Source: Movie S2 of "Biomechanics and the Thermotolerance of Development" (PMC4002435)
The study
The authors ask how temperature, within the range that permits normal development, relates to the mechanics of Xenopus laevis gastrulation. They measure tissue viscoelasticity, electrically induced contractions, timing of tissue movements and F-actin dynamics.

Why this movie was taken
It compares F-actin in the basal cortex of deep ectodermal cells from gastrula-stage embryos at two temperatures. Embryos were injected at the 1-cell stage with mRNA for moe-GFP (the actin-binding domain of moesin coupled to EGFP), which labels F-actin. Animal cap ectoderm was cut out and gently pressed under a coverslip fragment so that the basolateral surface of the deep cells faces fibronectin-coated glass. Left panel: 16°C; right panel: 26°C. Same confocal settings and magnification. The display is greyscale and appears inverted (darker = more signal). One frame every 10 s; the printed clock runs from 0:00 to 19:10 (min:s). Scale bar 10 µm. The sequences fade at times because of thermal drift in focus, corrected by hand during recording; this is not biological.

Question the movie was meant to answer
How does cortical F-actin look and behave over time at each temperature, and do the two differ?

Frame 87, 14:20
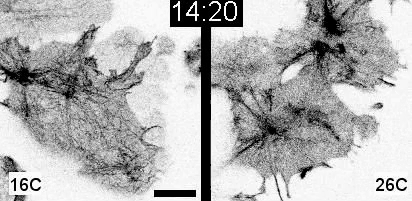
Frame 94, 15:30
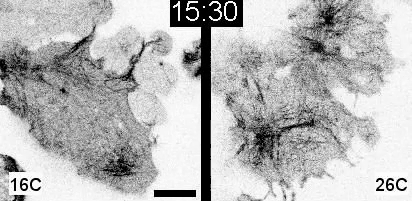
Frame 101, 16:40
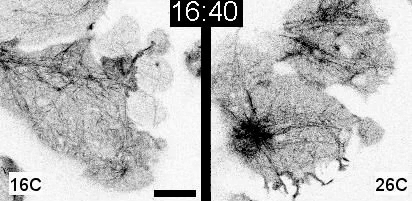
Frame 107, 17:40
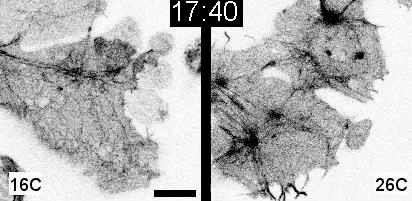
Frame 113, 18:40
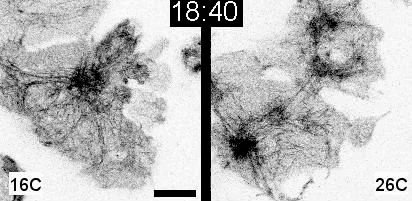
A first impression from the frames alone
A contracted focus leaves a compact F-actin dot that outlives its cables and stays nearly still for minutes. Seen in frames: after the inner focus shrinks, a dot of about 1 µm stays within about a micrometre of one place from 14:40 to 18:00. Around it the cables thin, reconnect through it as a vertex and later leave it isolated. The rest of the pattern changes within tens of seconds, so this dot is a long-lived exception. A second dot near the opposite margin holds its place from about 4:50 to 6:30. Inference: the dots could be crosslinked remnants protected from disassembly, podosome-like adhesions, or F-actin on a vesicle or yolk platelet. A contraction could leave such a dot as a site for the next focus, since the large 18:40 aster forms beside it and engulfs its position.

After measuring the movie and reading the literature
Actin contractions can leave a long-lived dot
In a film of frog embryo cells, two collapsing actin foci, one at 16°C and one at 26°C, each left a compact actin dot about 1 µm wide that lasted for about four minutes or more; what the dots are made of, and how often foci leave them, is unknown.

What the movie cannot settle comes first: there is no myosin or adhesion marker, no turnover measurement and no depth information, and I did not count how many foci leave nothing behind. The claim is therefore limited to events in two explants.

Deep ectoderm cells of the frog gastrula gather cortical F-actin into foci that usually dissolve within a minute or two. The first reader noticed that one 16°C focus left a small dot. That is real. A blob 2.4-3.4 µm wide becomes a dot about 1 µm across, tracked in every frame from 14:30 to 18:40, while the surrounding pattern decorrelates to 0.36 in a minute. A second 16°C dot lasts from 2:40 to about 7:00. A third, missed before, separates from a collapsing 26°C focus and lasts about 9.5 minutes, assuming identity across one blurred frame and a stage shift that it follows.

Of five compact spots examined, two came out of collapsing foci, one began as a cable end beside a focus, one had no visible focus, and one was preceded by a hollow ring. Long-lived spots are rare but not unique: 5 of 622 tracks at 16°C and 11 of 1179 at 26°C last 18 frames or more, and most of these were not classified.

"Nearly still" is only roughly right: dot A wanders about 2 µm. Its steps match the nearby cortex within one pixel in 9 of 12 intervals, but three intervals disagree, two of them as the new aster pulls in. This leans against a glass-fixed contact without excluding it. The idea that the dot starts the next focus fails in the one clear event: the focus peaks 5.4 µm away and the dot moves toward it.

The best explanation for A is a dense leftover of the focus core. The nearest paper I opened, a later model from this field, finds small persistent remnants of destabilised asters in simulation and notes persistent actin structures in some embryonic settings. What remains new is an undescribed live example. Actin on an organelle is a serious rival, at least equal for the 26°C dot, which sits beside a pale round area.

The source paper's Fig. 4, the only figure of this experiment, and its text time contractions and do not mention residues; Text S1 was only word-searched. The 16°C dot's life falls within the plotted cold range; the 26°C dot's exceeds the warm one. This is a modest lead.

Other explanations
1. Actin on a vesicle, vacuole or yolk platelet (about 30% for A; at least equal to the remnant reading for C). For: C lies beside a pale round area from frame 59 to the end, and the same cell shows a hollow actin ring at frames 86-98. Against for A: no hollow centre at this resolution, arises from a focus, acts as a cable vertex.
2. Podosome-like or other adhesion (about 15%). For: fibronectin-coated glass, size near 1 µm, small movement of B and C. Against for A: about 2 µm of drift, then displacement toward the aster; no ring resolved. Not excluded.
3. Membrane fold, retraction-fibre base or debris (about 10%). For: B is at the margin; the pale-lobe dot lasts about 3 min without a visible focus. Against for A: interior, condenses from a focus.
4. Display, splice or focus artefact (<1%): dots dim with focus and C moves with the stage.

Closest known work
Nearest: PMC6171965 (opened). Same: Xenopus punctuated contractions; asters last a few minutes; simulated asters can leave a small remnant whose core persists and traps motors. It also mentions persistence of some actin arrays in vivo, including 'nodes' late in gastrulation, which narrows the novelty. Left as new: an unreported example, in this movie, of a compact dot left by a focus (2 events).
PMC5708734 (opened): submicron actin clusters as mesh nodes moving with myosin II and recruiting podosomal proteins; smaller, not left by a contraction.
PMC5316839 (opened): Arp2/3-driven stars and asters in HeLa, including star-to-aster transitions; no contraction remnant in the passages read.
PMC4002435 (source, opened): contraction durations only.
Luo et al. nodes/asters is known here only through PMC5708734; earlier Kim and Davidson work was not found by search, so earlier live reports cannot be excluded.

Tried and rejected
Camera or display spot: rejected, C moves with the stage shift. Pure noise: rejected by frame-by-frame tracking. Glass-fixed contact for A: disfavoured only. Seeding by A: not supported, 1 event. Tracking C without re-seeding gave a false loss at frame 104, recovered in a check. Tracking D failed from wrong seed coordinates; D is described by eye. Not done: count of all foci with and without a remnant, classification of every long track, chance test for foci near dots, temperature comparison (one explant each).

